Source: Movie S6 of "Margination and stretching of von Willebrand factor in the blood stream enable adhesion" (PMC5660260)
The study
The authors combine computer simulations of blood flow with microfluidic experiments to study how the blood protein von Willebrand factor (VWF) behaves at different flow rates and hematocrits (Ht, the volume fraction of red blood cells).

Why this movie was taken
It is the experimental recording of VWF near the bottom of a collagen-coated channel (350 x 75 µm) under flow. Washed human red blood cells in buffer, with recombinant EGFP-labelled VWF (green) added, are perfused through. Red blood cells are not labelled. The authors read immobile bright spots as VWF molecules or aggregates attached to the channel bottom, and the diffuse green background as VWF flowing near the wall. Two panels: top, Ht = 0.1; bottom (outlined), Ht = 0.5. Inverted fluorescence microscope, CCD camera. The printed clock is in minutes, from 0 to about 8 min 39 s, over 20 frames. Scale bar 50 µm. The wall shear rate is not stated for this movie; the experiments used 100 to 1,000 per second.

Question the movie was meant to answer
What happens over time to the fluorescent VWF signal at the channel bottom at each of the two hematocrits?

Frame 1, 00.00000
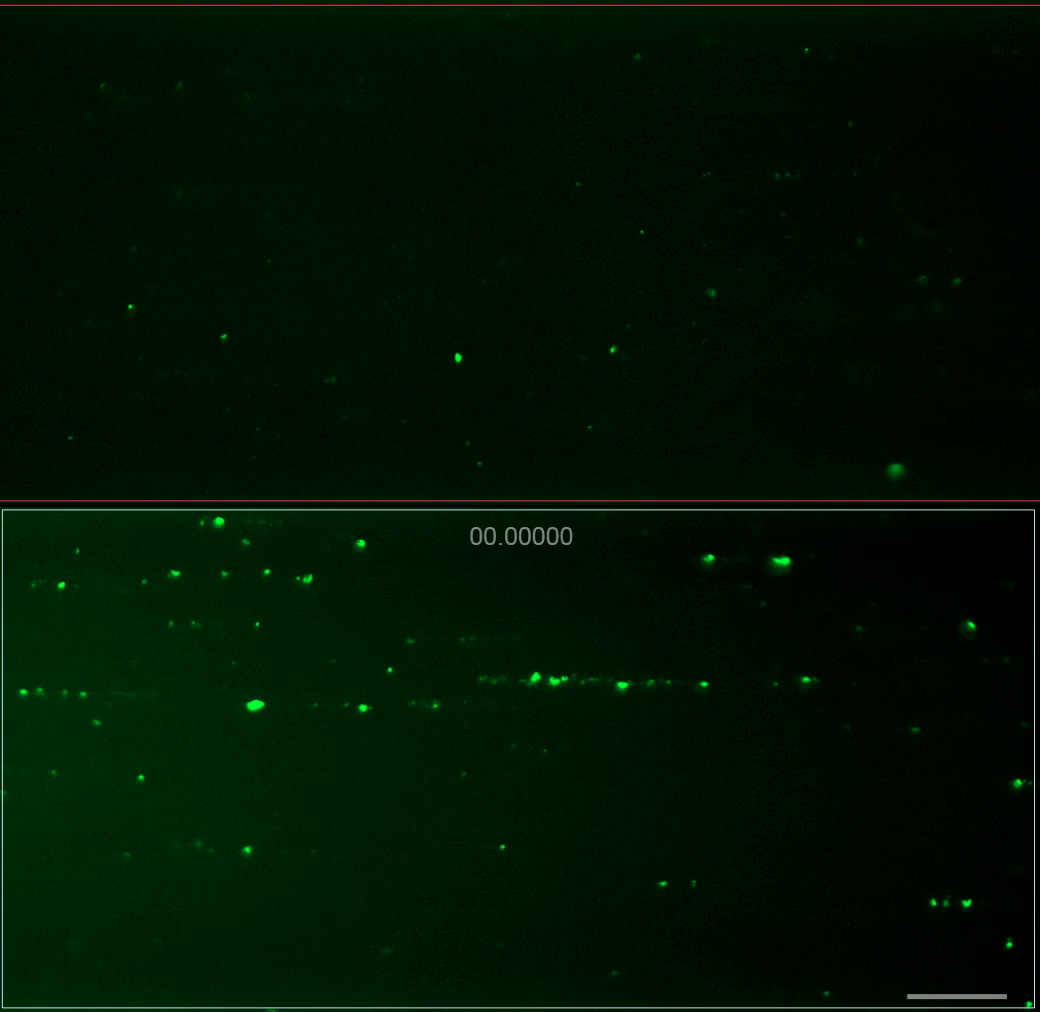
Von Willebrand factor (VWF) is a long multimeric plasma protein that binds exposed collagen, mainly through its A3 domains. In other work it stays compact at low shear and stretches at high shear, exposing A1 domains that capture platelets. Here red cells are washed and suspended in buffer, so the collagen-coated floor reports VWF delivery and attachment largely without platelets. Flowing red cells are deformable and drift away from walls, leaving a cell-poor layer; their collisions can push other particles into it, a process called margination. The experiment asks whether a denser red cell suspension brings more VWF to the wall.

At clock zero the two floors already differ. At Ht 0.1, EGFP-VWF forms a few scattered, mostly faint spots over a nearly dark background. At Ht 0.5 the spots are more numerous and brighter, and several sit in rows joined by faint threads along one shared axis, probably the flow direction. These could be VWF strands stretched between attachment points, or aggregates that stuck one behind another. Diffuse VWF signal is stronger toward one end of the Ht 0.5 field, though uneven illumination could contribute. Because VWF is already attached, only later change will separate ongoing delivery from this head start.

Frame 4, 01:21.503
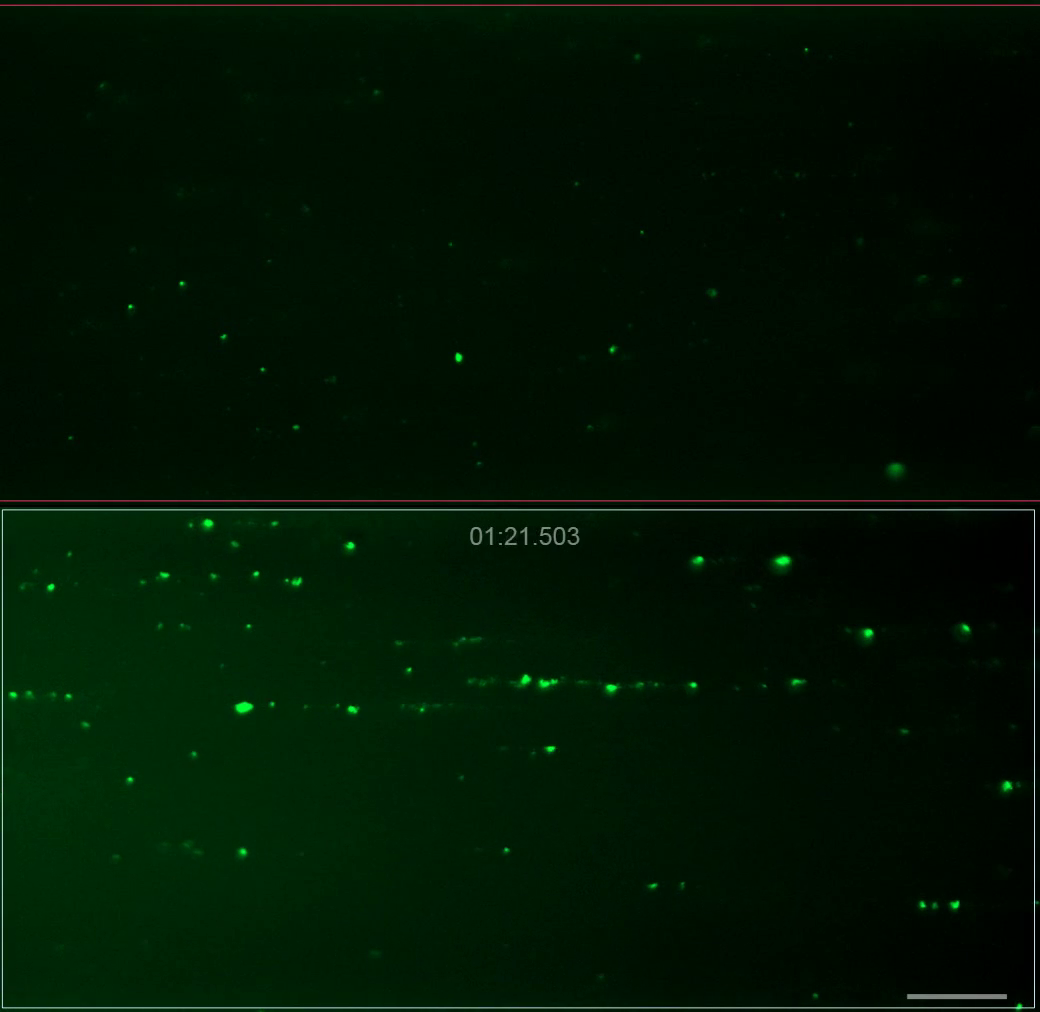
VWF is still arriving on both collagen floors, but attachment is only partly permanent. At Ht 0.5 the whole pattern shifts together by about 5 µm (stage drift, not VWF movement). Against it, bright new deposits have settled mid-channel and downstream, and smaller ones appear beside older aggregates. One deposit first appears drawn out along the row axis, then compact: a VWF bundle stretched by shear that then recoiled is possible, but so is an aggregate caught sliding during the exposure. It landed on a row that already carried faint VWF spots at clock zero, so it joined that row rather than starting it.

A few attached aggregates creep several to about 15 µm the same way along the rows, supporting these as the flow axis. Drag is probably breaking some VWF–collagen bonds while new ones form downstream. A bright spot near the downstream edge has disappeared, probably detached.

At Ht 0.1 the floor gains only a few small spots and loses some faint ones. Gains at Ht 0.5 are brighter, consistent with red cells driving larger VWF aggregates wallward, but the interval is short. The diffuse signal also rises by about a fifth at Ht 0.5, step by step and all along the field, while at Ht 0.1 it holds level. More VWF is therefore probably flowing near the Ht 0.5 floor.

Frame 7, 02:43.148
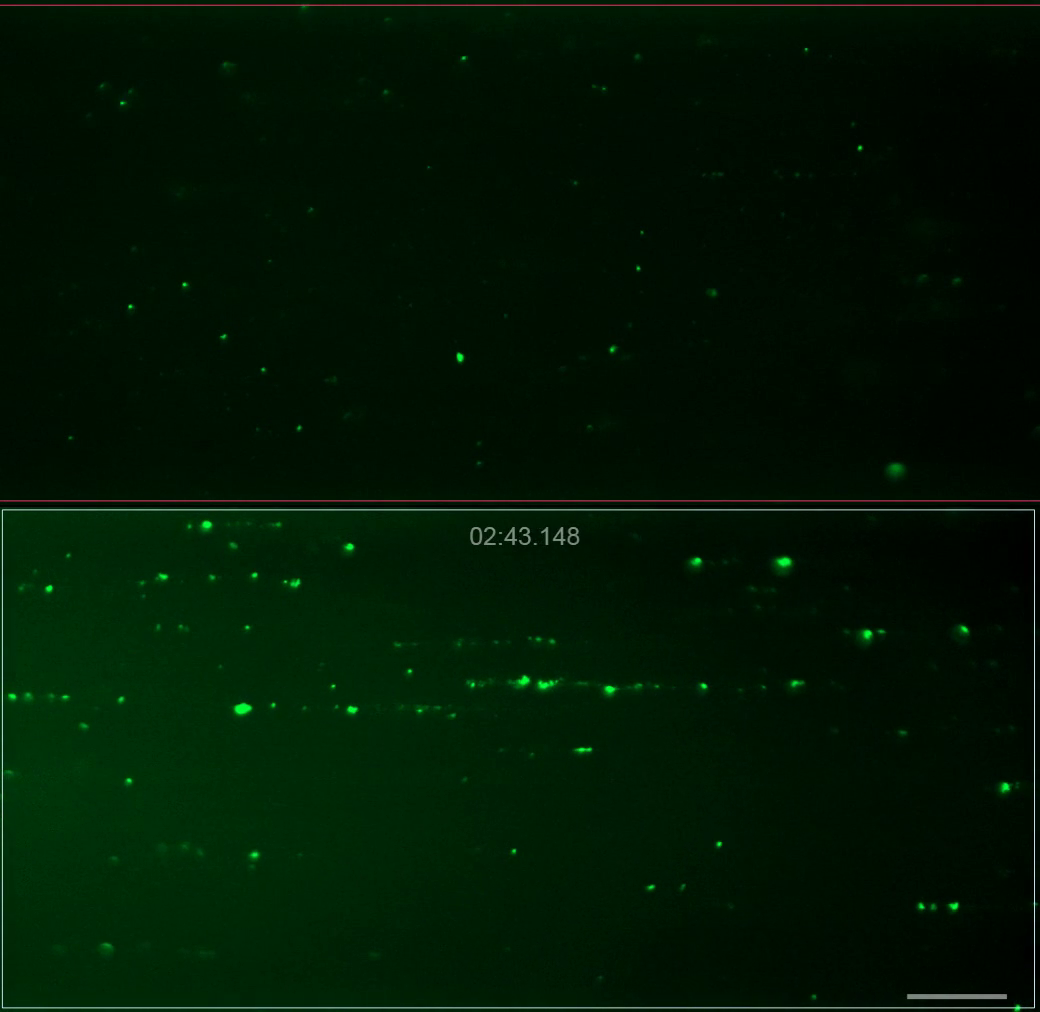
VWF attached at Ht 0.5 is being dragged and partly remodelled. One mid-channel aggregate creeps about 17 µm downstream in unequal steps of roughly 3, 8 and 5 µm, and lengthens along the flow axis. It stays elongated across successive recordings, which argues against exposure blur; at its longest it resolves into two lobes, so two aggregates travelling together, or one stretched between them, would both fit. The faint VWF behind it was there before it arrived, so it is not a trail left by this aggregate. Another spot holds still, then jumps about 6 µm, as if a few VWF–collagen bonds failed together and re-formed. The largest deposits barely move, probably because they have many bonds.

Delivery continues on both floors. At Ht 0.5 a few spots appear between the rows and one row extends downstream, while a small spot is lost. Ht 0.1 gains roughly as many small, distinct spots, mostly late in the interval, weakening my earlier suggestion of consistently brighter gains at Ht 0.5. Its floor still holds far less VWF overall. Diffuse VWF keeps climbing at Ht 0.5 by about a tenth and barely changes at Ht 0.1, so the near-wall stream, more than the count of new spots, separates the two hematocrits here.

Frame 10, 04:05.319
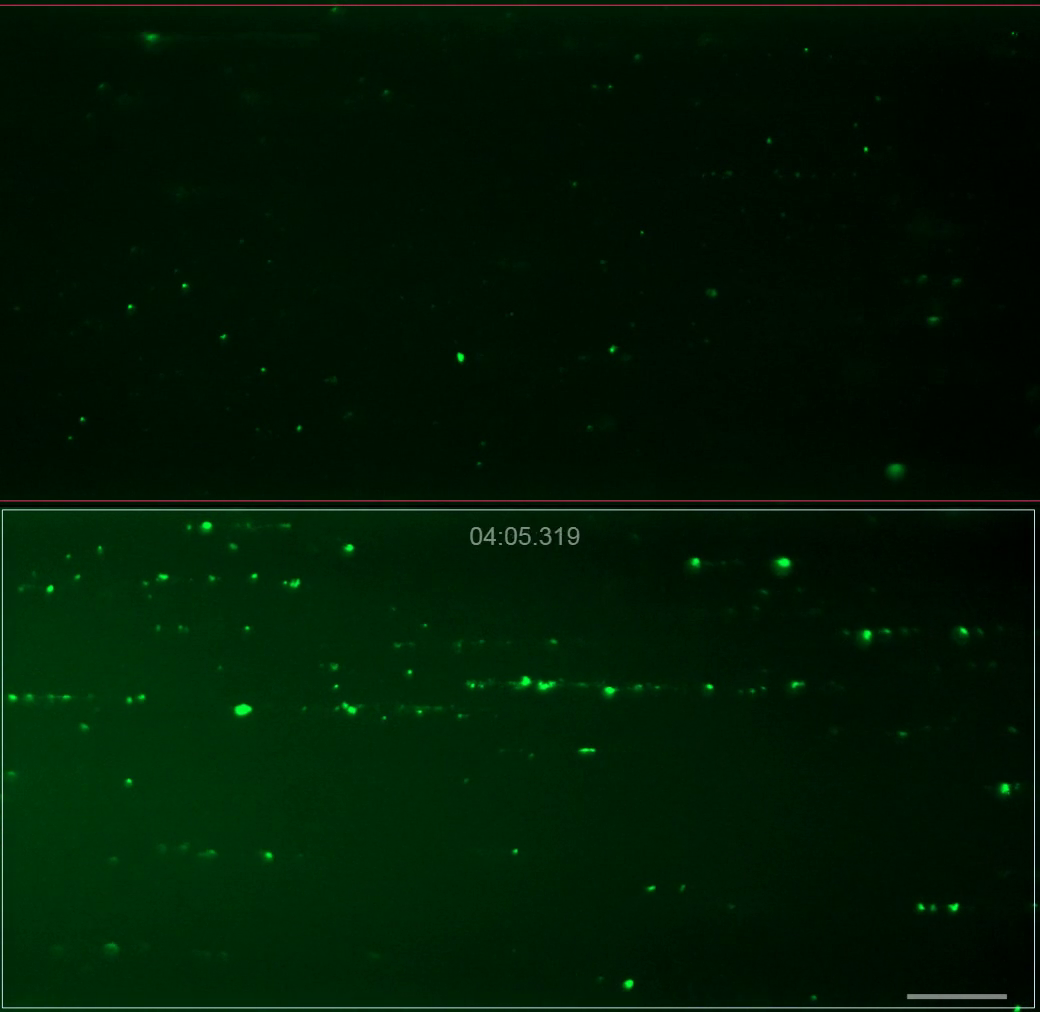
VWF at Ht 0.5 is now accumulating faster than it is lost, whereas at Ht 0.1 attachment and loss roughly balance. The Ht 0.5 floor gains a bright deposit near one side of the field and about eight smaller ones, many beside or downstream of older aggregates; it loses only a few, including one distinct isolated spot. Ht 0.1 gains about five spots but loses a similar number, some formerly distinct, so its sparser coverage probably reflects turnover as well as slower delivery.

Drag keeps remodelling the attached VWF. One aggregate creeps about 7 µm downstream at a nearly steady pace, while the elongated one slows to about 2 µm, perhaps held by new collagen bonds. A single upstream spot becomes two, by splitting or a new arrival. At Ht 0.1, a new deposit carries a faint streak about 80 µm long along the flow axis: either a tethered strand or VWF moving during the exposure.

Diffuse VWF rises by a further tenth or so at Ht 0.5, by a similar amount upstream and downstream, but stays level at Ht 0.1. Deposits that hold still do not brighten, so stronger illumination is an unlikely cause; more near-wall VWF, or a fine bound layer too small to resolve, would fit.

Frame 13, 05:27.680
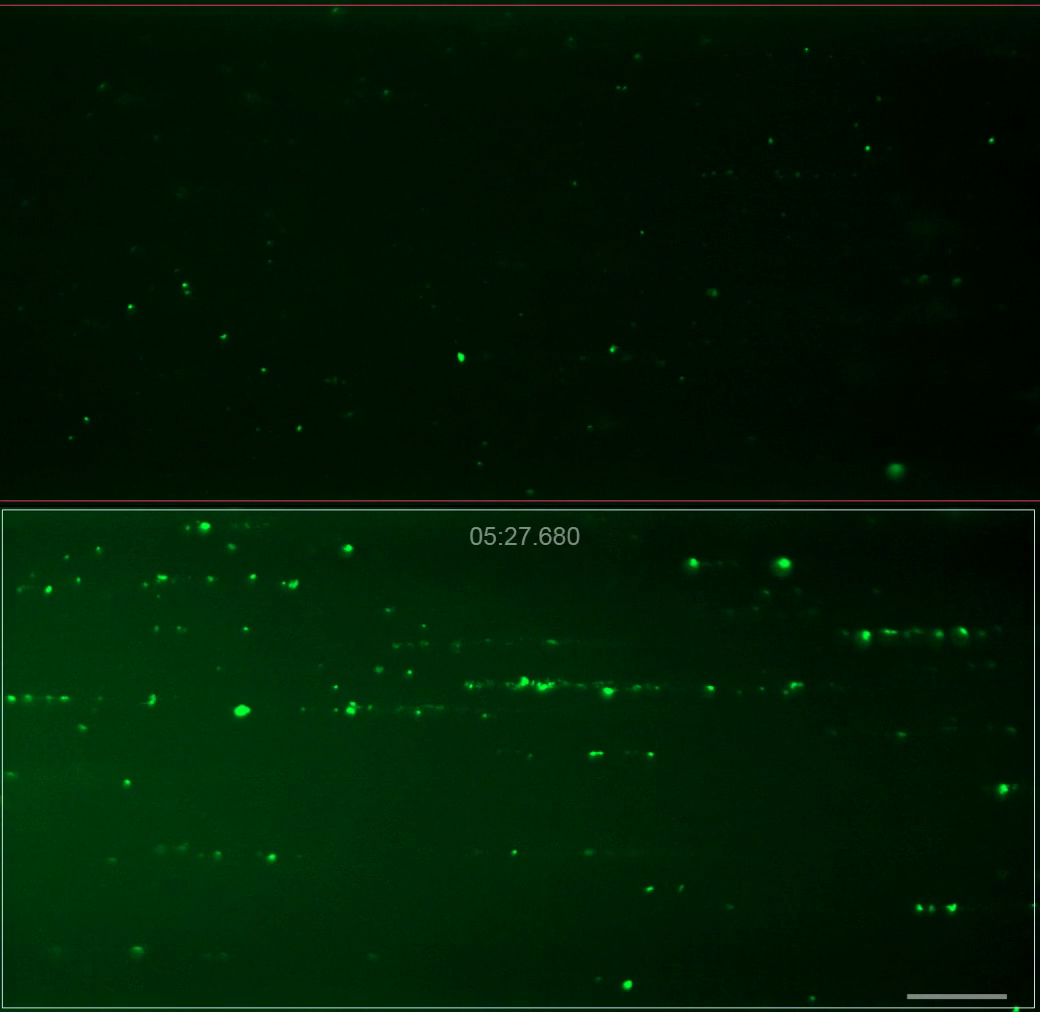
At Ht 0.5, attached VWF is spreading and gaining along existing flow rows rather than covering bare collagen evenly. Downstream of a large deposit, VWF first appears against its edge, then as separate spots filling the gap to the next deposit, about 45 µm away. A piece probably broke free and re-bound, though fresh capture could look similar. The elongated aggregate creeps another 5 µm, and a bright spot with faint VWF behind it appears about 28 µm ahead, so VWF can also settle in front of an aggregate on collagen that looked bare. Another aggregate jumps about 10 µm and then slows, while two upstream neighbours close up into one deposit. A few small spots vanish.

At Ht 0.1, gains now slightly outnumber losses: the newcomers are mostly faint, but one distinct spot lands near the downstream end and begins to creep. The streaked deposit I called new was probably only passing: a bright spot appears 130 µm downstream in its row, then vanishes, making a stable tether unlikely.

Diffuse VWF climbs again at Ht 0.5 by about a tenth, so that since clock zero it has grown by some 70% at mid-field, and the formerly dark downstream end now clearly carries it. At Ht 0.1 it remains level.

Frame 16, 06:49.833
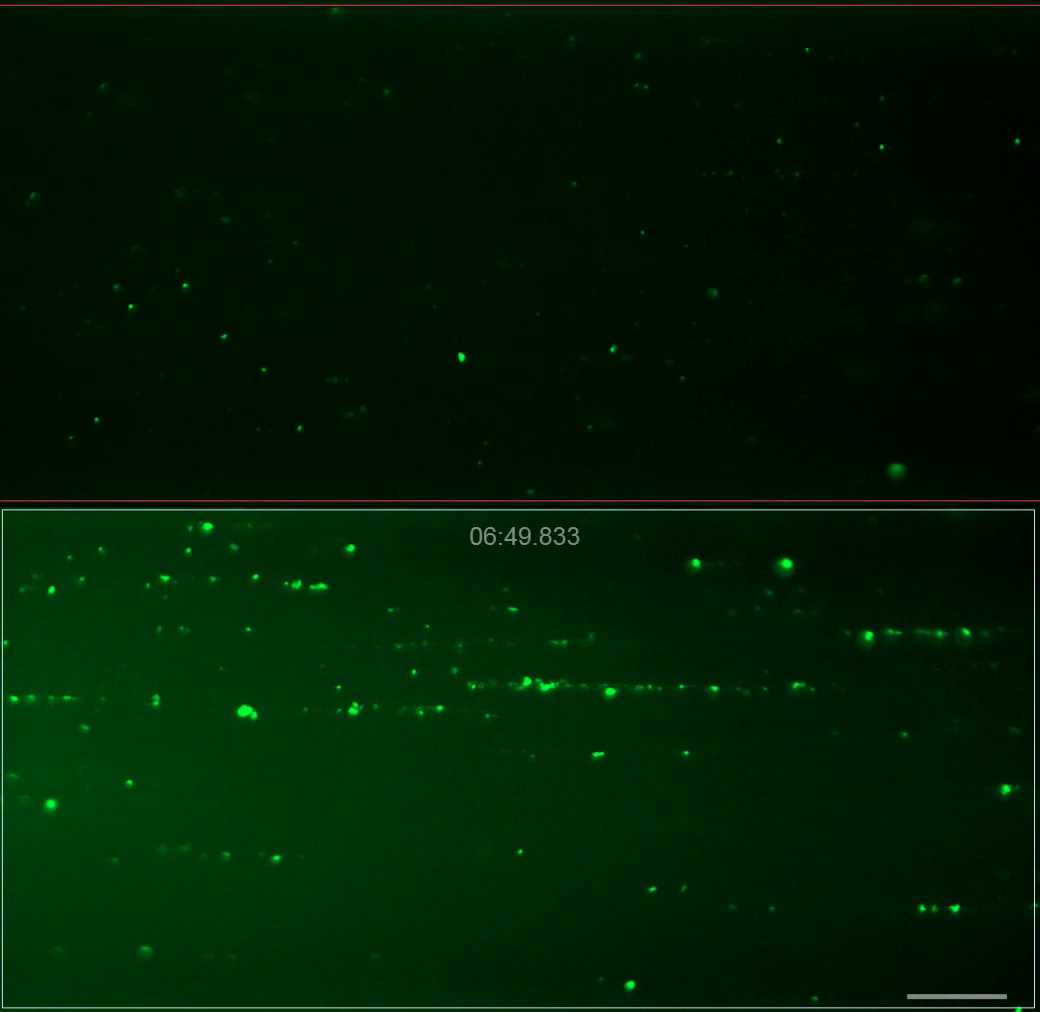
VWF on both collagen floors is slipping downstream while still attached. At Ht 0.1, several isolated spots move about 4 to 13 µm the same way; most hold still, then jump, fitting bonds to collagen that fail together and re-form. At least some apparent gains and losses there are therefore probably displaced VWF, which complicates my earlier count. Truly new spots remain few and mostly faint.

At Ht 0.5, VWF still accumulates. A deposit appears just downstream of an upstream cluster, creeps about 5 µm and lengthens. The cluster stays similarly bright, favouring new capture over splitting. The largest deposit gains a lobe on its downstream edge, which enlarges it by about a third rather than reshaping it, so this too looks like newly captured VWF. Smaller spots extend other rows. A bright deposit also appears on nearly bare collagen, but only at the end, so it may be passing.

The spot ahead of the elongated aggregate creeps about 16 µm in uneven steps without leaving a visible trail. The elongated aggregate itself now holds. Diffuse VWF rises a little further at Ht 0.5 and stays level at Ht 0.1, so near-wall supply and attachment are growing together in the dense suspension.

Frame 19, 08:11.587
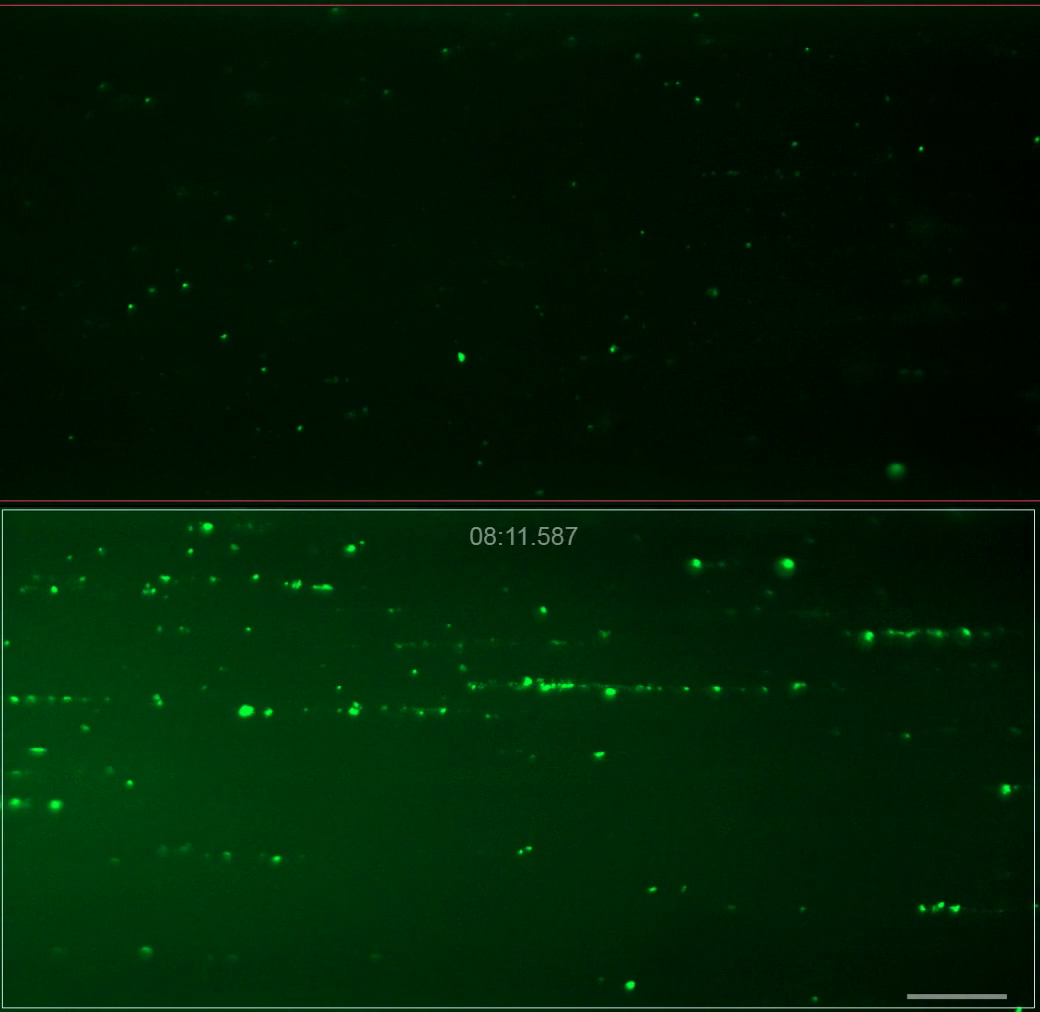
VWF at Ht 0.5 is still being captured, and weakly held pieces slide from one resting place to the next. The lobe on the largest deposit's downstream edge holds, then jumps about 5 µm and stands clear as a separate spot. The large deposit returns to the size it had before the lobe appeared, so the lobe was probably an aggregate that paused against it and moved on, not a fragment torn from it. Similarly, a small spot probably travels about 25 µm in steps and stops against a downstream neighbour. VWF already on the floor may give passing VWF a foothold: in other work immobilised VWF binds further VWF (PMC3488313). That would extend rows without any splitting.

Two bright deposits appear near the upstream edge. One holds, then jumps about 11 µm and looks stretched along the flow, although movement during exposure could mimic this. All the brightest earlier deposits persist, so last interval's late arrival on nearly bare collagen probably attached; one isolated smaller spot is lost.

At Ht 0.1, several spots slip 8 to 19 µm, some in jumps and others in smaller steps. At least two small newcomers hold for about 27 s, so weak delivery continues, but coverage stays sparse. Diffuse VWF still edges upward at Ht 0.5, and not at Ht 0.1.

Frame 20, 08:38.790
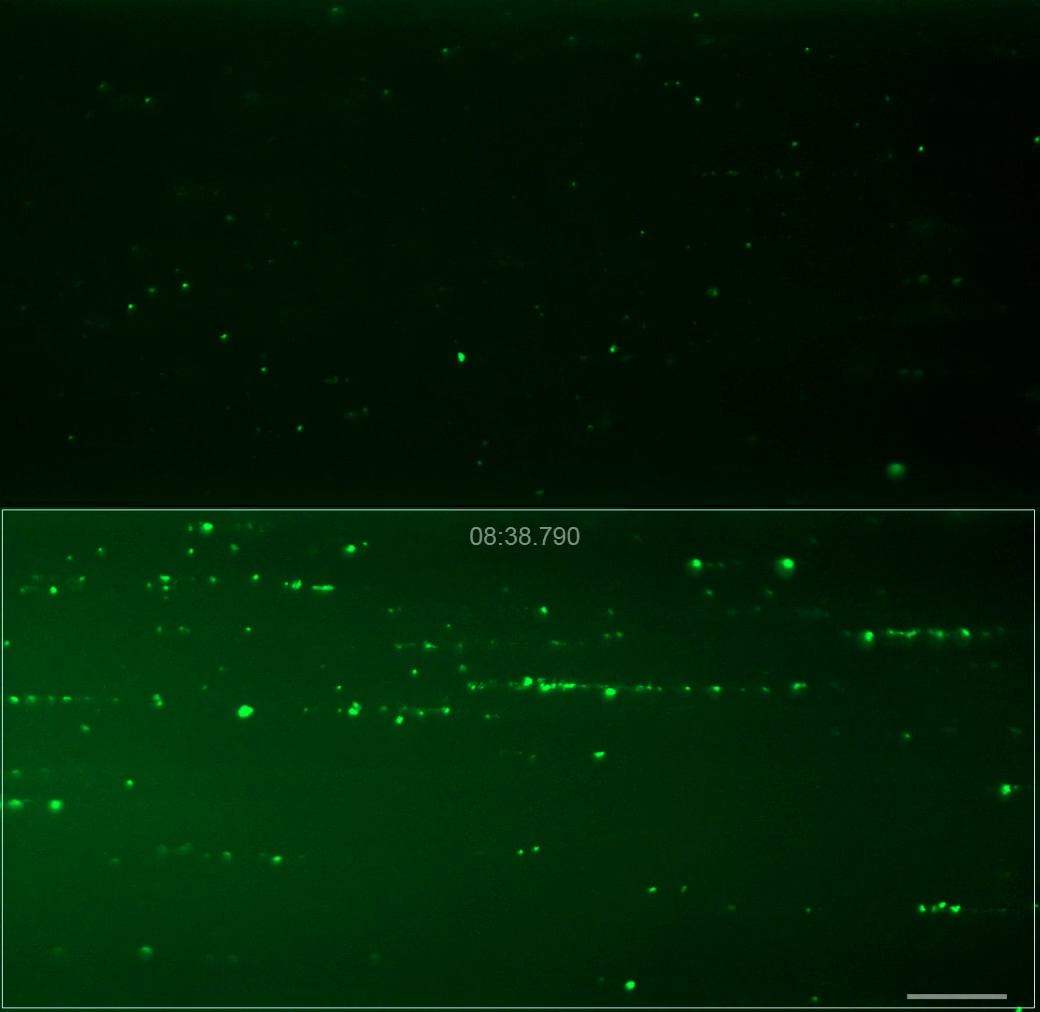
VWF at Ht 0.5 ends the movie with capture, slippage and loss all still under way. The piece that had paused against the largest deposit has gone, and a similar bright spot now sits about 65 µm downstream, slightly to one side of that row; it may have re-bound there or washed away while other VWF was captured. The stretched deposit near the upstream edge has also vanished, so its collagen bonds were short-lived even though it was bright. The small traveller upstream moves on about 6 to 8 µm to the next deposit, leaving the faint older spot it had stopped against in place. One small spot becomes two, and another row gains a bright spot. The largest deposits hold.

At Ht 0.1 no spot moves, appears or disappears. After the earlier slipping, this complete stillness suggests a repeated final image, so it is weak evidence for stable attachment.

Overall, bound VWF grows clearly at Ht 0.5, and the diffuse signal there has about doubled since clock zero, rising in small steps all along the field. Ht 0.1 ends with more small spots than it began with but stays sparse, and its diffuse VWF is nearly unchanged.

